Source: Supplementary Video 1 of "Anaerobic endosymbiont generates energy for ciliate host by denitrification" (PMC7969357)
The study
The authors sample the deep, oxygen-free, nitrate-containing water of Lake Zug, a permanently stratified freshwater lake in Switzerland. They study the single-celled eukaryotes living there, whether these cells harbour other microbes, and how they obtain energy without oxygen. Most of the paper uses DNA and RNA sequencing, fluorescence labelling of fixed cells and incubations with labelled nitrogen compounds.

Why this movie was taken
It is part of the basic description of the organisms in the lake water, showing a living, unfixed ciliate. The water was collected in May 2019 from 189 m depth. The view is greyscale transmitted light microscopy in a single panel, with no fluorescent marker and no stated treatment; the cells are wild, not a laboratory strain. According to the methods, live ciliates from this sample were picked from the water and imaged on an upright Zeiss Axio Imager 2. Scale bar 50 µm. There is no printed clock, and the frame interval and playback speed are not stated. The paper does not identify the other objects in the field.

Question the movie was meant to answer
What does a living ciliate from this water look like, and what, if anything, does it do over time?

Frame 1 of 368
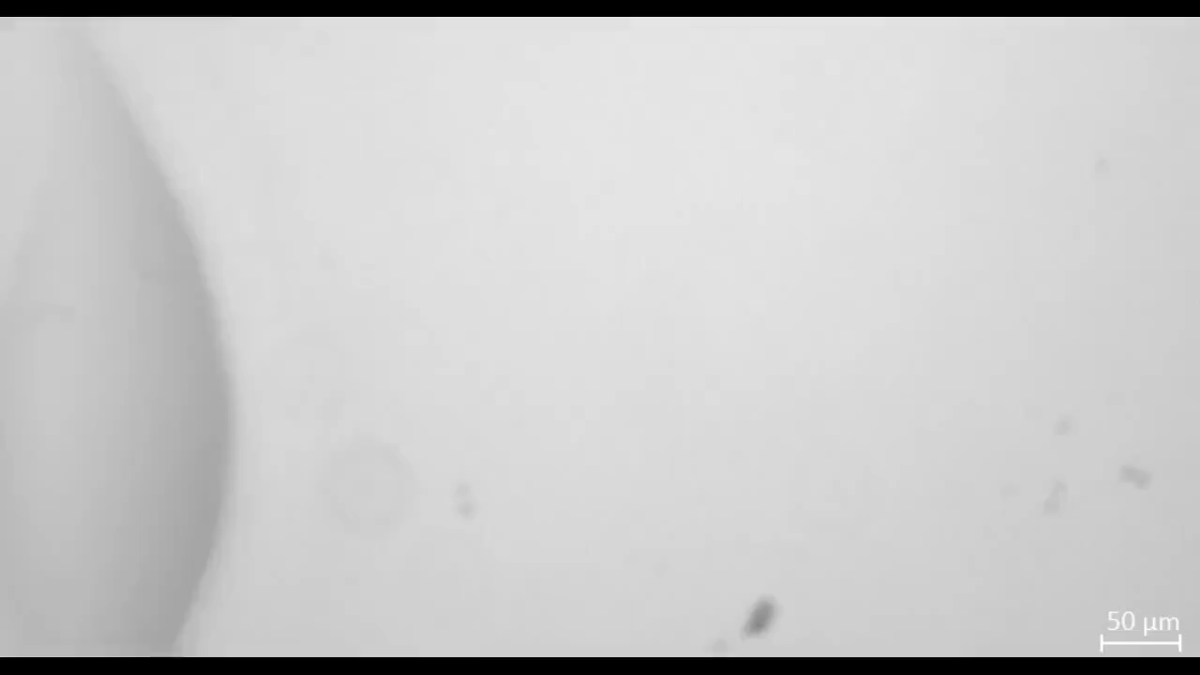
The system is a wild ciliate from Lake Zug's oxygen-free deep water, a single cell that has to swim, feed and make ATP without oxygen. Ciliates in general swim by beating rows of cilia anchored in a stiff cortex, and many sweep bacteria into a mouth and digest them in food vacuoles. In other anaerobic ciliates, mitochondria are often reduced to fermenting, hydrogen-producing organelles, and prokaryotic partners inside the cell may consume that hydrogen. Here nitrate offers another possible electron acceptor, and the wider study asks whether resident microbes help the host gain energy. This unlabelled movie can test only form and behaviour, such as whether the cell swims, turns or changes shape; it cannot report respiration or identify a symbiont.

No cell can yet be recognised with confidence as a ciliate. The best candidate is the compact, dense body at the lower edge, roughly 25 µm long and so plausible for a small ciliate, but neither cilia nor a mouth is resolved, and one frame cannot show whether it moves. The fainter, smaller specks could be detritus or other microbes. The huge smooth-edged body, about 400 µm across the visible part and lacking cellular structure, is probably not the ciliate, perhaps a bubble or droplet boundary.

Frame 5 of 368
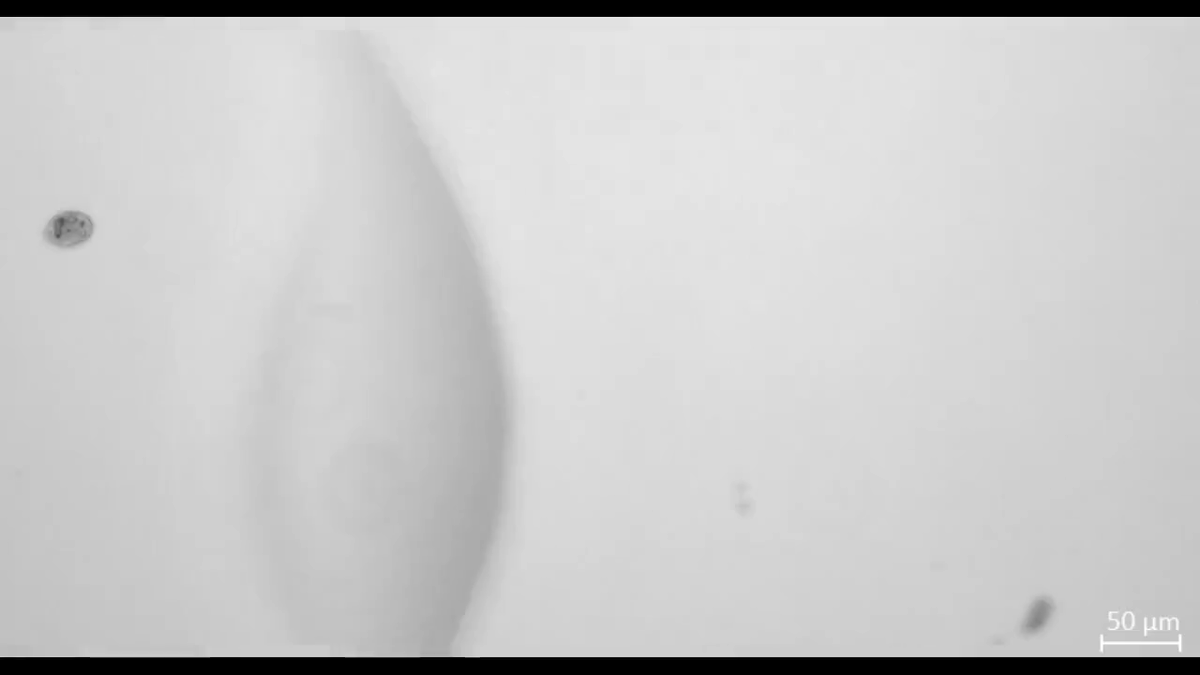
A much better candidate for the ciliate has come into view: an oval cell about 30 by 23 µm, with a smooth outline and several dark inclusions packed into its cytoplasm. In ciliates such inclusions are often food vacuoles holding ingested bacteria, but they could also be storage granules, mineral crystals or other organelles, and nothing here identifies symbionts. Cilia are not resolved.

Most of the motion is not swimming. The dense body, the specks and the large smooth-edged body all shifted together by about 175 µm, so the stage was probably being moved to bring this cell into view. The oval cell lagged that shared shift by roughly 5 µm over the last step, and its inclusions look slightly rearranged, which hints at slow swimming or rolling under its own cilia, though one step cannot settle it.

The dense body I favoured earlier kept its orientation and moved passively with its surroundings, so it is more likely detritus or an inactive cell.

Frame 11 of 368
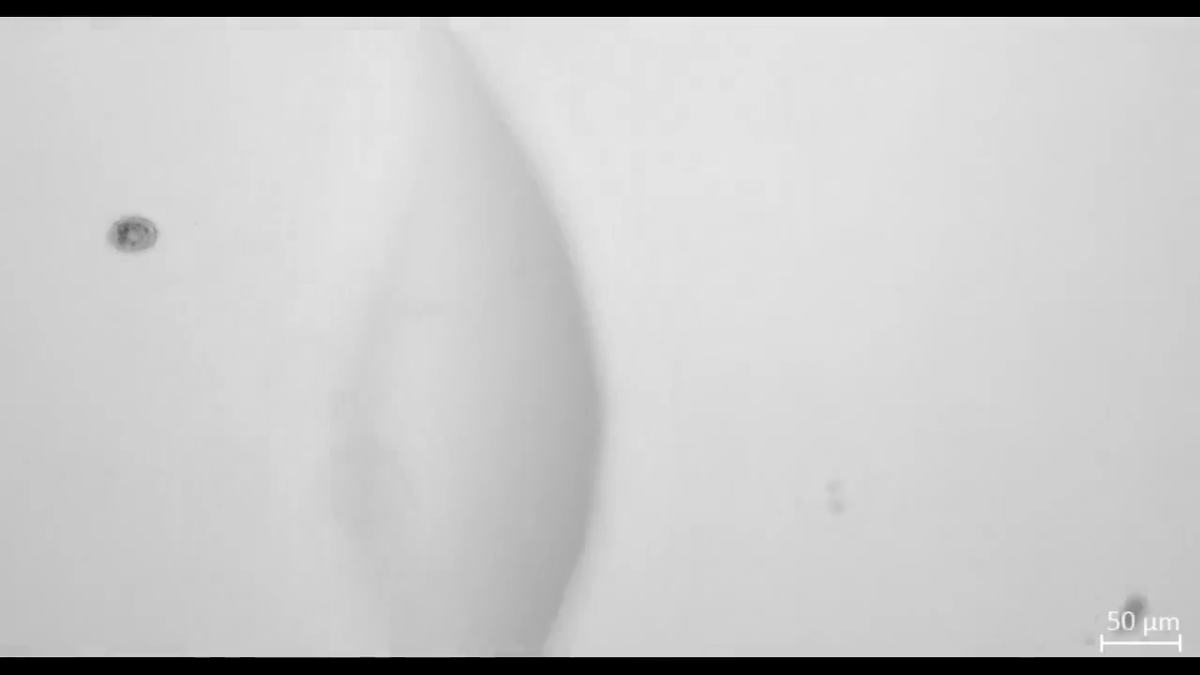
The oval cell appears to be swimming slowly under its own power, which strengthens the earlier hint. While the specks, dense body and large smooth-edged body shift together by about 58 µm as the view moves, the cell falls steadily behind, by roughly 3 µm per frame and about 18 µm in all, a little over half its length. Local flow could still carry it if the other objects are stuck to the glass.

The cell also seems to roll: its tilted long axis levels out, and the dark inclusions change from scattered spots to an arc around a paler centre, while its size and outline hold. Ciliates commonly rotate as oblique ciliary beating drives them forward, and a stiff cortex would keep the outline constant. Cytoplasmic streaming or a focus change could also rearrange the inclusions.

The faint round shadow over the large body stays fixed in the view, so it is probably optical, not a nucleus.

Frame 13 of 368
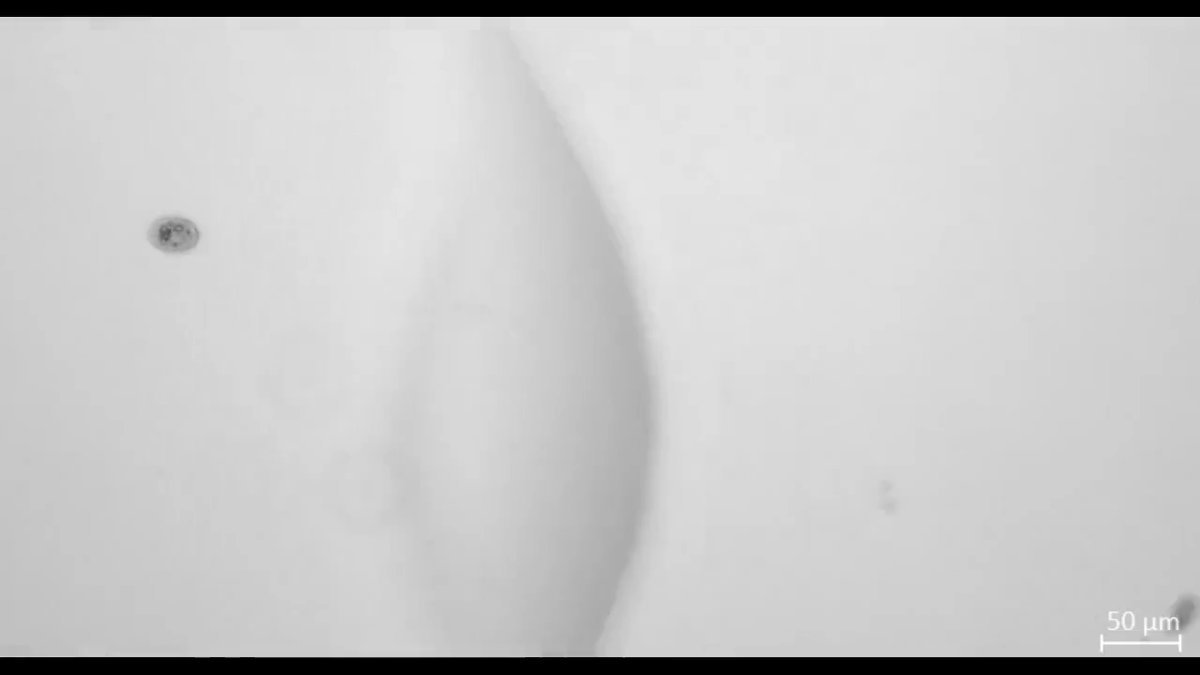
The ciliate candidate keeps swimming slowly and steadily. While the specks, dense body and large smooth-edged body move together by about 33 µm, the cell moves only about 26 µm, so it slips another 7 µm behind them. That matches the earlier 3 µm or so per frame and brings the total since frame 5 to about 25 µm, most of a body length. The slip runs along the cell's long axis with almost no sideways drift, as expected if coordinated cilia are pushing it along that axis, although cilia are still unresolved and local flow is not excluded. Without a frame interval, this gives no true speed.

The inclusions change again, from an arc around a paler centre to a cluster with small pale gaps, while the oval outline holds. This fits continued rolling beneath a stiff cortex better than a change in cell shape, but focus shifts or cytoplasmic streaming remain possible. Feeding and division are not visible.

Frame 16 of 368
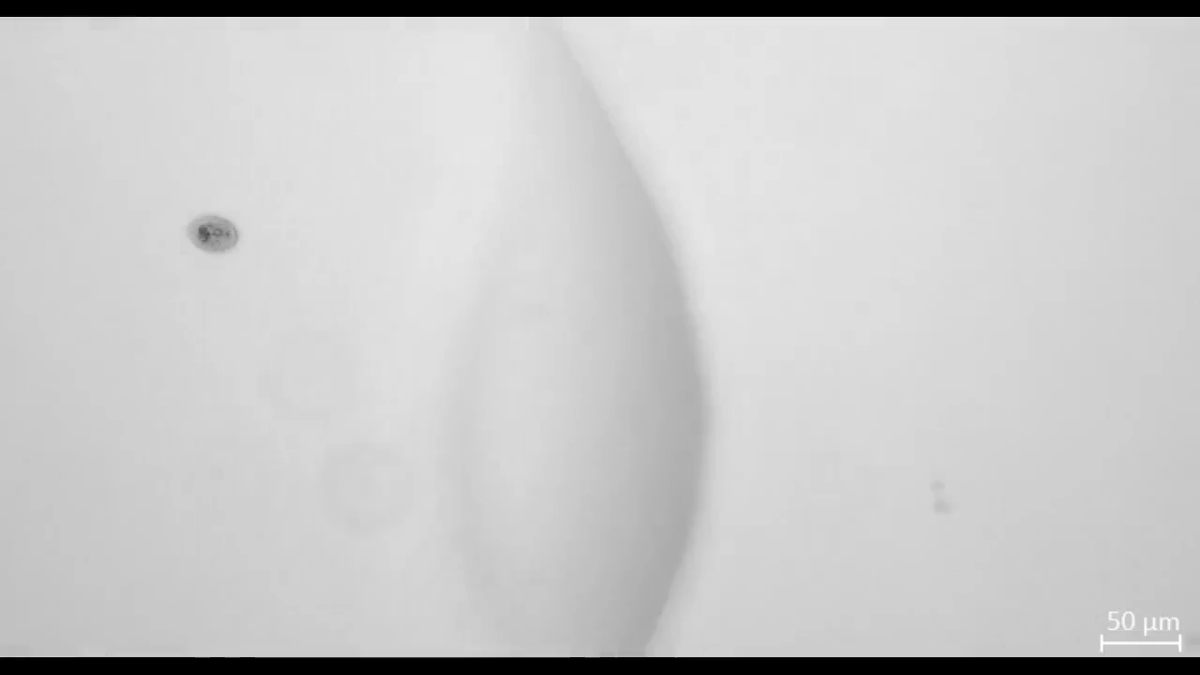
The ciliate candidate keeps swimming at an even pace while its body tilts slightly. The specks and large smooth-edged body shift together by about 33 µm as the view moves, but the cell shifts only about 25 µm, so it again slips roughly 3 µm per frame. It has now covered a little more than one body length against its surroundings since frame 5. A steady slip through uneven view movement suggests continuous ciliary propulsion, although a weak current past objects stuck to the glass could look similar.

The cell's long axis, level before, now slopes gently, yet its path barely bends. This would fit the slight wobble of a ciliate rolling as it swims, rather than a turn. The inclusions now look densest toward the leading end, with smaller ones trailing behind, under an unchanged outline. Rolling probably explains this, but the specks also resolve more clearly into a pair, so focus or motion blur may contribute.

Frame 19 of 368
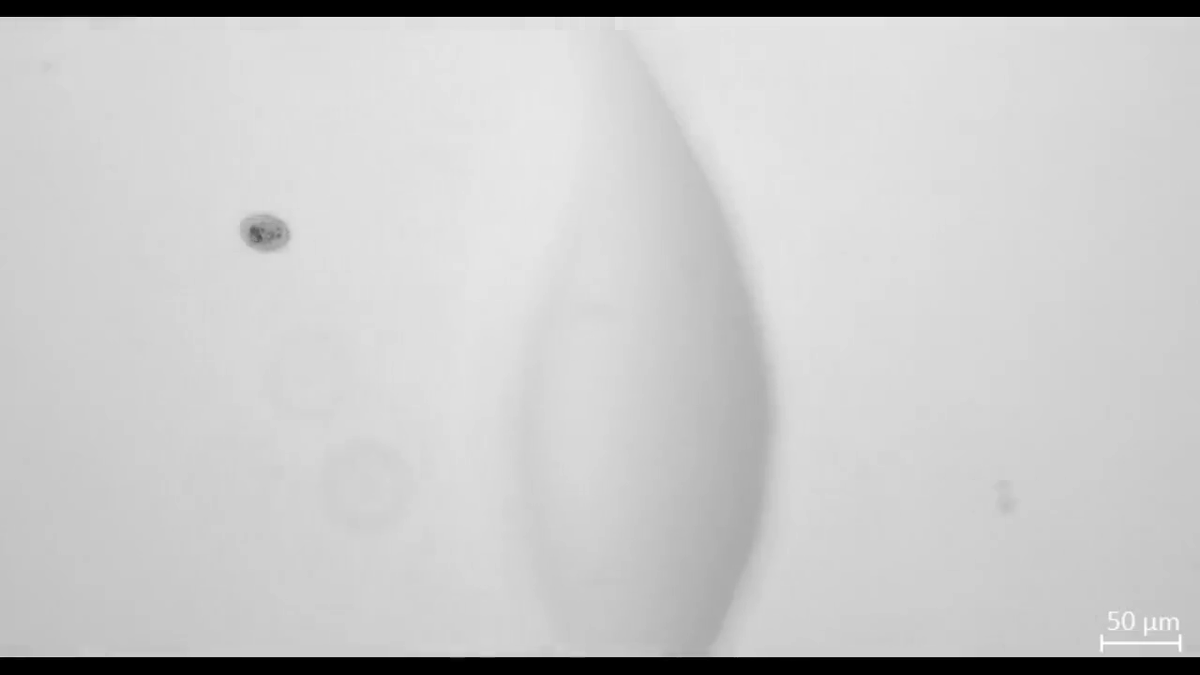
The ciliate candidate keeps swimming at the same slow pace, away from the large smooth-edged body. The specks and that body shift together by roughly 42 µm, but the cell shifts only about 33 µm, bringing its total slip since frame 5 to around 40 µm, or about one and a third body lengths. The view moves faster with each frame while the slip stays near 3 µm per frame. This makes a passive lag caused by the view movement less likely and favours continuous ciliary propulsion, although a steady local current could still do this.

The cell holds its course, gentle tilt and oval outline, with no reversal, turn or contraction. The dark inclusions still gather mainly toward the leading end and change only slightly, so this interval adds little evidence for rolling; the small differences are within what motion blur or focus could produce.

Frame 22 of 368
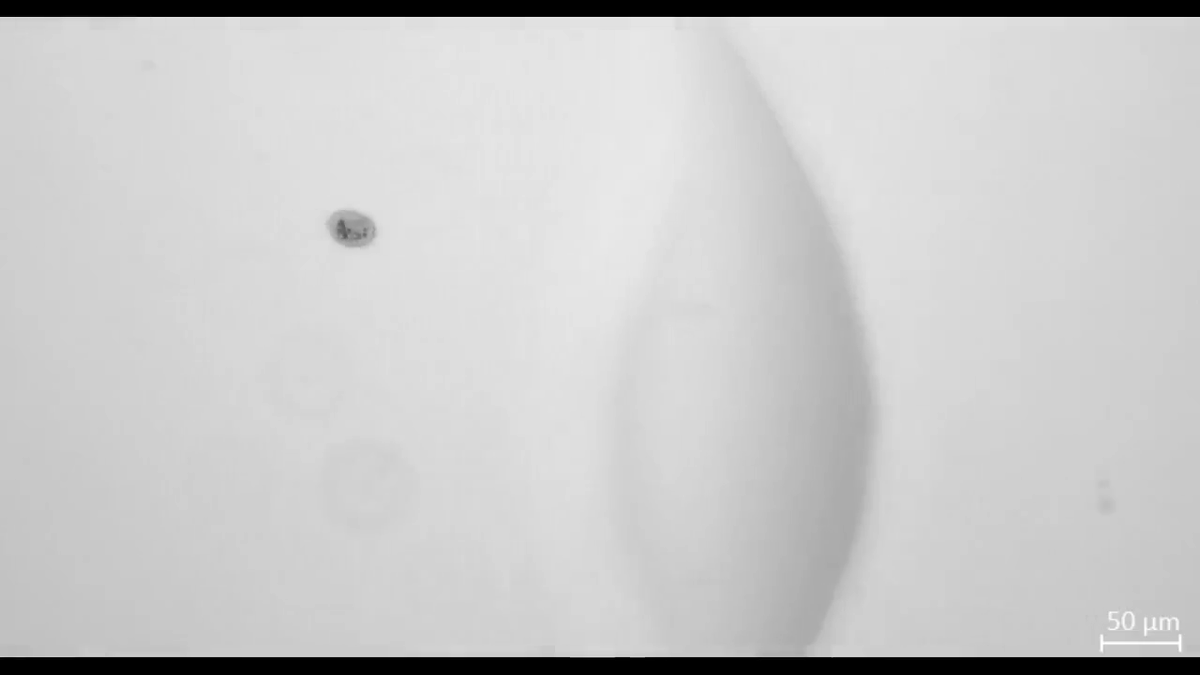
The ciliate candidate keeps swimming steadily, and its path now seems to follow the slope of its body. The specks and large smooth-edged body shift together by about 64 µm, but the cell shifts only about 55 µm, so it again slips roughly 3 µm per frame, for a total near 50 µm since frame 5, more than one and a half body lengths. It also drifts about 2 µm sideways, toward the side its leading end points to, while the specks hold level. A cell pushed along its long axis by cilia should steer this way. The drift is small, so a weak current remains possible.

The inclusions reshape from a compact cluster into a branched group at the leading end with a short trail behind, under an unchanged oval outline. This again favours rolling beneath a stiff cortex, after little evidence for it in the last interval, though focus or cytoplasmic streaming could contribute.

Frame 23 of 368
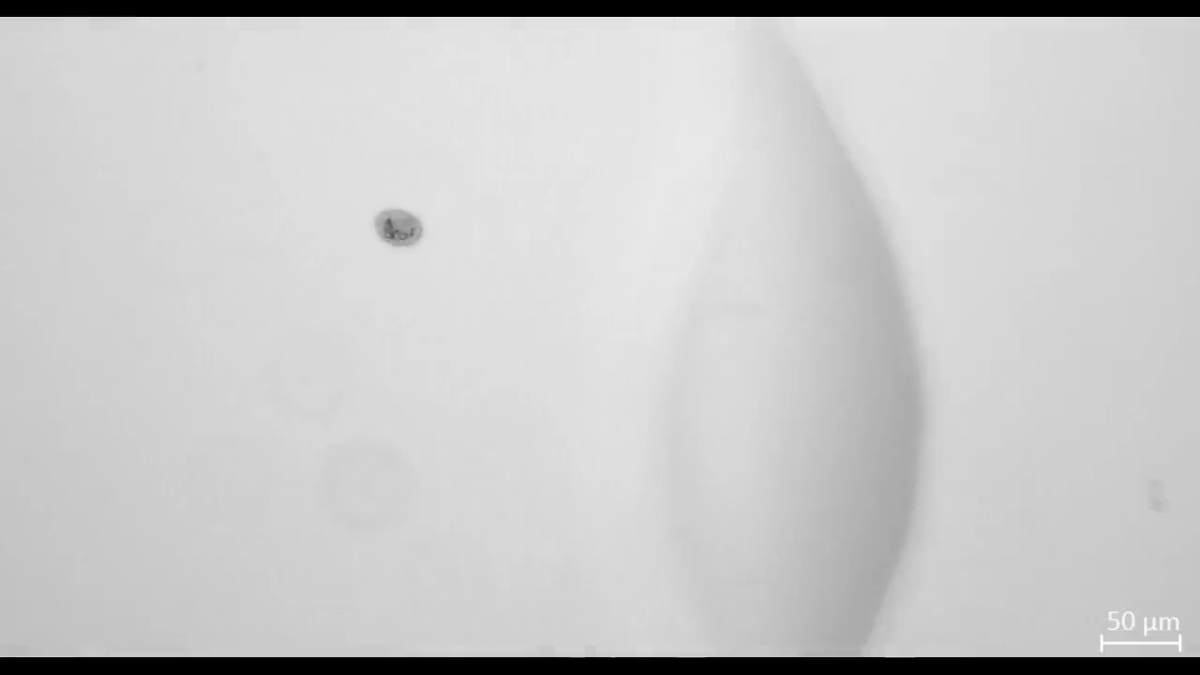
The ciliate candidate keeps swimming at its usual slow pace, with no sign of a stop, reversal or turn. In this single step the specks shift by about 32 µm as the view moves, while the cell shifts about 29 µm, so it again slips roughly 3 µm behind them. The sideways drift seen last time does not clearly continue: any offset is under 1 µm, too small to separate from measurement error, so the evidence that the cell steers along its tilt stays weak.

The inclusions now form a bent row, reaching up at the leading end and running along one flank beside paler cytoplasm, whereas before they made a branched cluster with a short trail. The oval outline and tilt hold, so the cell has probably rolled a little further beneath its stiff cortex, though motion blur or focus could account for such a small change.

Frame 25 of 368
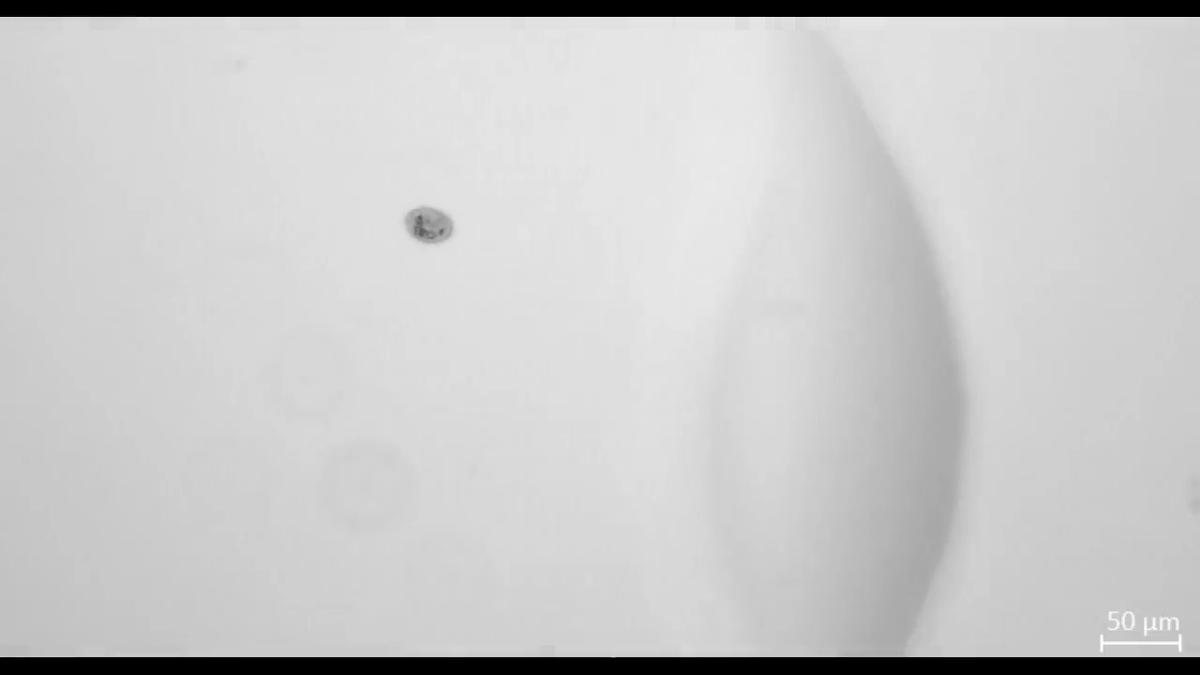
The ciliate candidate keeps swimming at its own pace even as the view movement falls sharply. Its surroundings shift by about 19 µm in the first step but only about 7 µm in the second, yet the cell slips roughly 3 to 4 µm behind them each time, bringing its total to around 60 µm, or about two body lengths, since frame 5. Drag from the moving view should have weakened with that slowdown, so this is further support for steady ciliary propulsion. A constant local current would still look the same, and the cilia remain unresolved.

The cell holds its gentle tilt and oval outline without turning or reversing, and any sideways drift is too small to separate from measurement error. The inclusions change little: the bent row is now an L, upright near the leading end with a few spots trailing along the same flank. That fits slight further rolling, but sharper imaging as the view slows could also account for it.

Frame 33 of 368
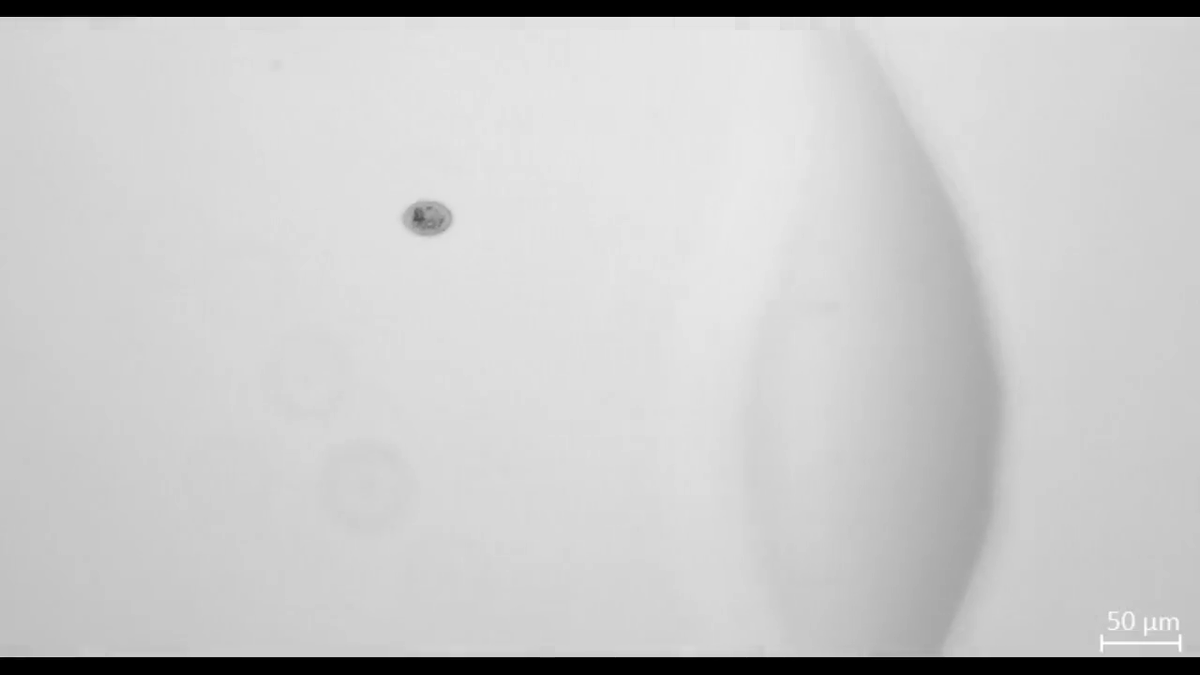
The ciliate candidate now shows its motion most directly, because the view nearly stops partway through this interval and the cell keeps going. While the large smooth-edged body shifts by only a micrometre or two, the cell itself moves about 6 µm away from it, so its displacement cannot be just a lag behind the moving view. Overall it slips about 24 µm, still near 3 µm per frame, bringing the total to around 85 µm, almost three body lengths. Continuous ciliary beating is the likeliest cause; a steady current is still not excluded.

The cell also drifts gradually about 4 to 5 µm sideways, toward the side its leading end pointed, while its surroundings stay level. This strengthens the earlier weak hint that it travels along its tilt. That tilt then levels out, and the L-shaped row of inclusions becomes a dense clump at the leading end with finer spots behind. Rolling with a slight wobble beneath a stiff cortex probably explains both.

